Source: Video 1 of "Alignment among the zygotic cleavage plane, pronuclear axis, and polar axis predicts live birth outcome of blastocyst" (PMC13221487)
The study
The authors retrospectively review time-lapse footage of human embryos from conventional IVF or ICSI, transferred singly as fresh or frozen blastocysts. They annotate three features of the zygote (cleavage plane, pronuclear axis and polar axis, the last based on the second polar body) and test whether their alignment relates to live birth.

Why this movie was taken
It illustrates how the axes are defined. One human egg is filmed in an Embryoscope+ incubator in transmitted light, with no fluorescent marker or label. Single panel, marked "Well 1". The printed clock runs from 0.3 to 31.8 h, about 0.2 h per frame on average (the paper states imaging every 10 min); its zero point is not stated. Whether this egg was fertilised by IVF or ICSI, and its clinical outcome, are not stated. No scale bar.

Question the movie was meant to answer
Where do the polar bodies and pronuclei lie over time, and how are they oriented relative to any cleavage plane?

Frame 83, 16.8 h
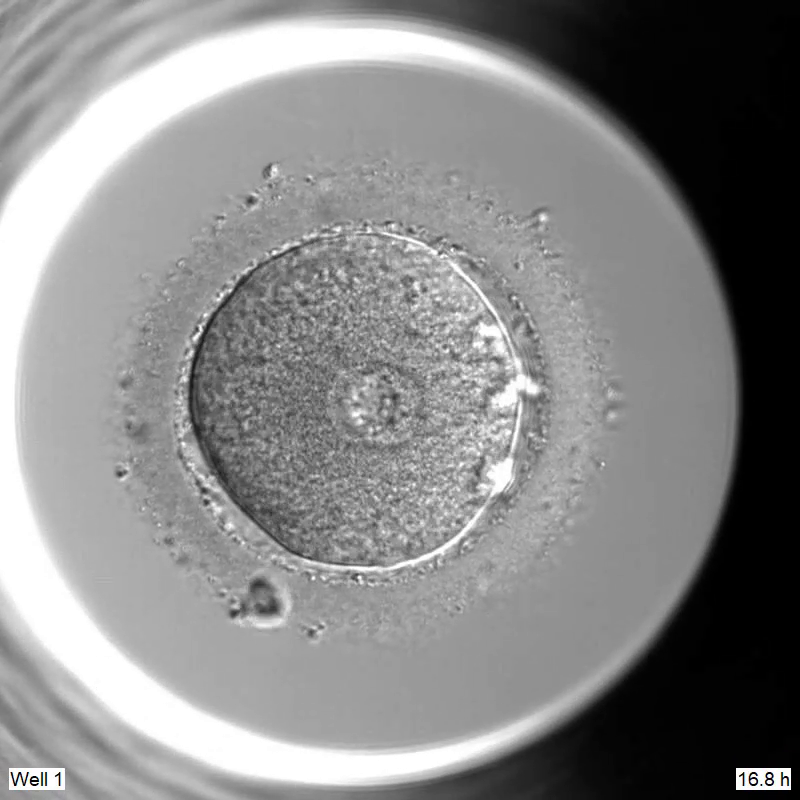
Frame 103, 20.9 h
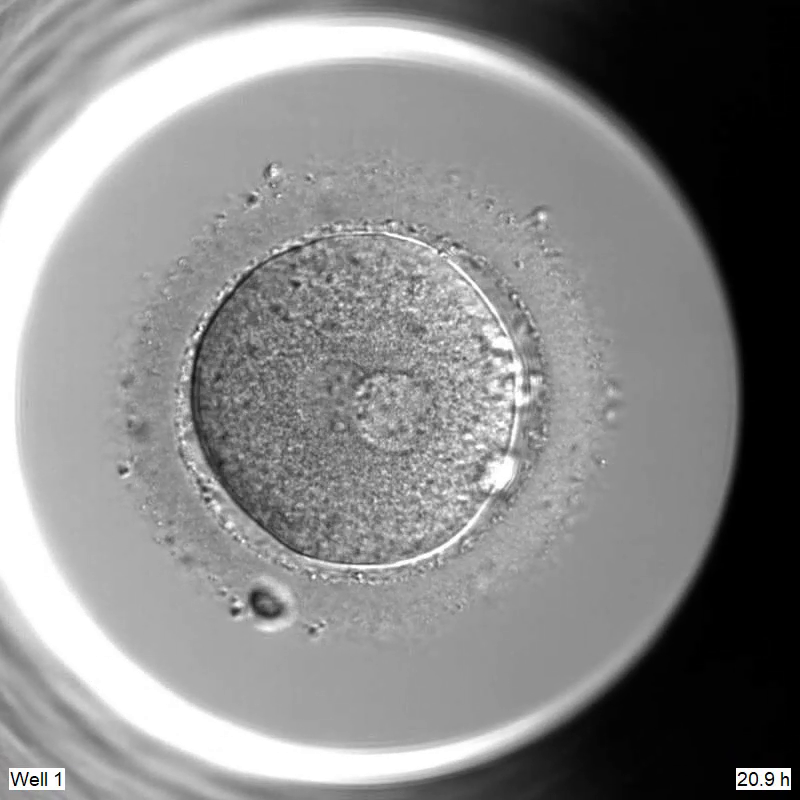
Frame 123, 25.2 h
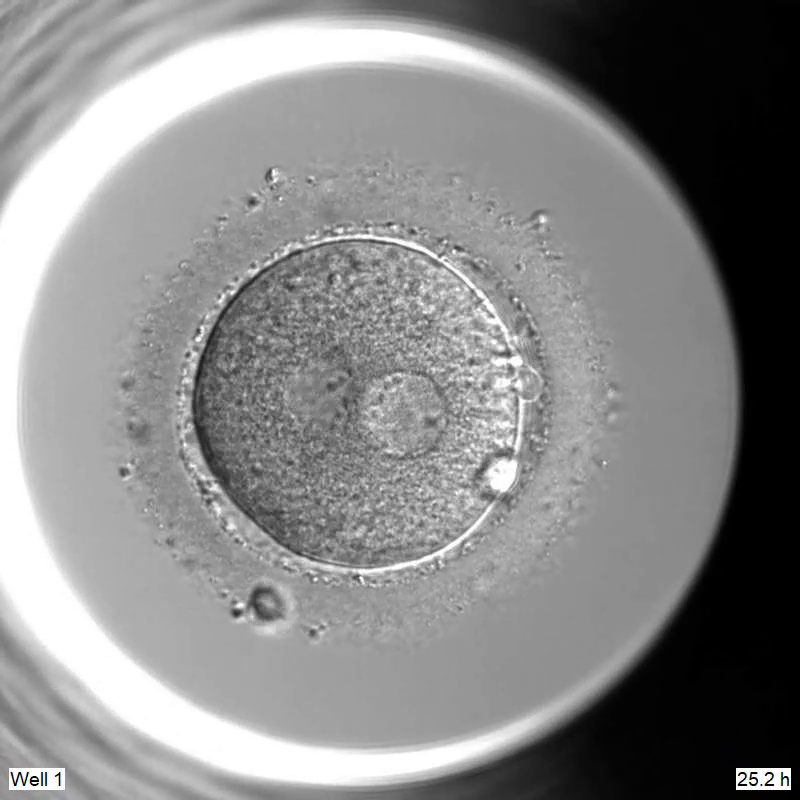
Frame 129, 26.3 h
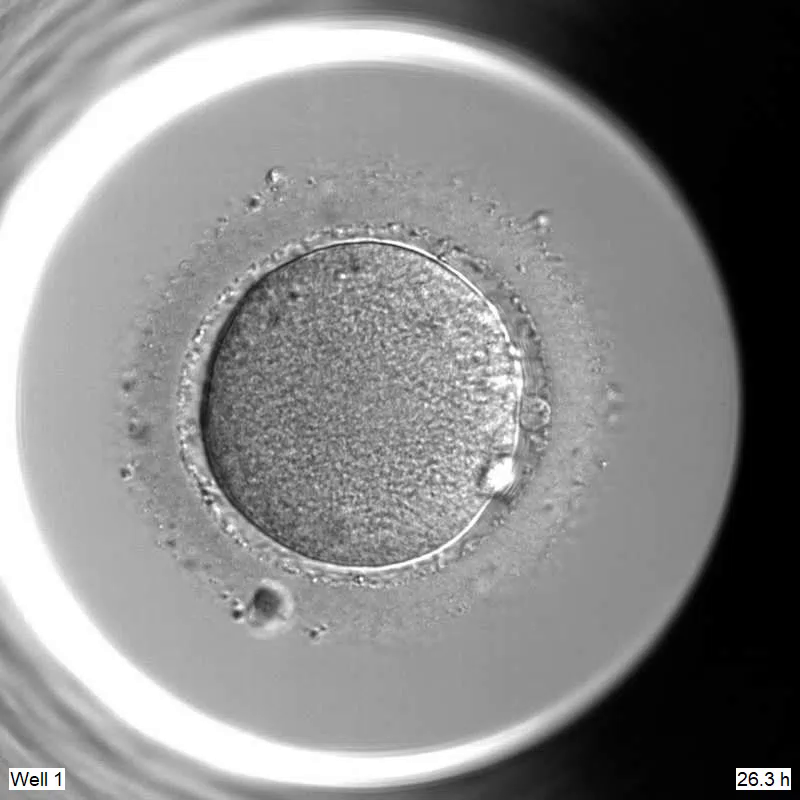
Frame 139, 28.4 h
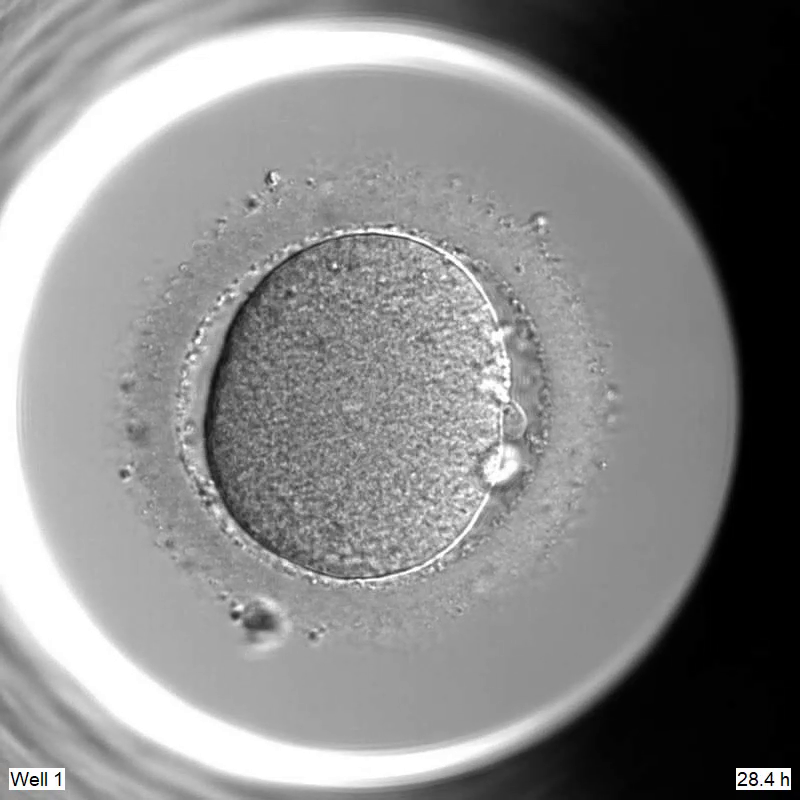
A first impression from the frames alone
The second polar body gives way to a long-lived streaky cortical patch plus a restless vesicle. Seen: the newcomer is a compact bright body until about 11 h. Jagged bright texture then appears inside the egg's edge. From about 15.4 h several bright patches with radial streaks occupy a broad arc and persist for many hours, while stalks and clear blebs appear outside. Established: human second polar bodies can move, shrink or fragment. Inference: crawling over the egg's face is the simplest reading. However, the persistent streaks inside the rim, with only a clear vesicle left outside, also allow partial refusion with the egg or a changed cortical domain beneath the body. Refusion could return a maternal chromatid set to the zygote.

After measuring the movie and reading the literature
A crawling second polar body on a zygote
In one filmed human zygote the second polar body, the small cell the egg discards, stays compact for hours and then spreads along the egg's edge as bright shifting patches and clear blisters, which most likely is the amoeba-like behaviour already described for this cell; whether any of it rejoined the egg cannot be tested in this movie.

What cannot be tested comes first. Whether any of the second polar body (PB2) rejoined this egg needs focal stacks or DNA and membrane labels; the movie gives one plane of one embryo. My automated check that the patches vanish after cleavage failed its own control.

PB2 is the tiny sister cell that a fertilised egg discards with surplus maternal chromatids. Here it appears at frame 24 as a compact bright body between egg and zona. The first reader saw it give way to streaky patches inside the rim and a clear vesicle outside, and raised refusion.

The change is real in this 1 zygote. Bright area outside the rim falls from about 600 px2 (frames 36-48) to 251 (78-90) and 74 (121-130), then rises to 168; inside it climbs from 15 to 301 and stays near 76-135. Inside texture exceeds the baseline maximum in 60 of 62 frames and a matched control arc in 59 of 62. The timing needs correcting: PB2 is compact to about frame 72 (14.7 h), and the switch comes at frames 73-78. There, one lobe with its own dark border slides along the rim, leaving a tail outside. Clear blisters swell and change shape later. The patches rearrange: correlation over eight frames is 0.05-0.17, against 0.72 for the first polar body, though plain cortex is only 0.21-0.32.

Does 'inside the rim' mean inside the egg? The first polar body shows most of its bright pixels inside the rim in 59 of 61 frames, yet at frame 140 it is a round body wholly outside. Position in one plane is therefore not proof of entry. This body is compact, so it does not control for the streaks. Only two pronuclei are seen before they break down. By eye, pieces lie at the furrow in frames 140-142 and no patchy arc remains from frame 143. I infer an external, mobile PB2, about 80%; refusion (5%) and an altered cortex (10%) are not excluded. PB2's end is unclear: one distinct polar body is followed afterwards.

The source paper, read in full with both figures and both tables, does not describe this. The nearest opened paper does describe the behaviour: among 282 human zygotes, PB2 was amoeboid, 'extending and crawling', in 42.6% by its text or 52.8% by its table. What is left as new is a detail of appearance in one embryo, so novelty is low. The other movie is too short to test repetition.

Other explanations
1) Partial refusion of PB2 with the egg. For: outside area falls 600 to 74 px2 while texture inside rises; only one distinct polar body is followed after cleavage. Against: bordered lobe, outside area rises again to 168, no third pronucleus seen. PB1 weakens the argument for it but does not exclude it. About 5%.
2) Altered cortex beneath the body. For: roughly radial streaks in one arc in 60 of 62 frames. Against: the pattern rearranges within hours, and by eye no patchy arc is left on the blastomeres; the automated check of that failed. About 10%, alone or added to the main explanation.
3) Focus, shading or compression artefact as the whole cause. For: right-hand rim is bright from relief shading. Against: excess above baseline in 60 of 62 frames and above the matched control arc in 59 of 62. About 3%.
The remaining 2% is other causes.

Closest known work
PMC11989818 (opened; figures and videos not viewed): 282 human ICSI zygotes; PBII static 24.8%, the rest amoeboid ('extending and crawling'), ruffling ('many extensions around it, expanding and contracting'), shrinking or fragmenting. Amoeboid is given as 120/282 (42.6%) in the text and 149/282 (52.8%) in its Table 1. Same: crawling, extension and shrinking between extrusion and first cleavage. Left as new: only the detail of streaks seen inside the rim in one plane, and the clear vesicle, which I did not find in the passages read.
PMC9337984 (passages opened): mouse PB2 and zygote exchange protein and RNA before the two-cell stage. Same: continuing link. Differs: mouse; no crawling or refusion in the passages read.
PMC13055190, PMC13518657 (abstract openings only): zygotes with 3 or 5 pronuclei; here two are seen.
Searches for PB2 refusion or reabsorption gave no matching human case.

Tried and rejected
First rim fit: wrong centre, discarded. Fixed brightness threshold inside the rim: dominated by shading, replaced by baseline-subtracted excess. Correlation with unequal arcs: replaced by width-matched windows, which reduced the contrast with plain cortex. Two post-cleavage patch measures (blob area; rim spot fraction): both swamped by cell edges and granules, so the loss of the patches rests on sight only. Movie 2 as repeat or control: too short and too early; two textured bodies lie over the egg face there but are not identified.

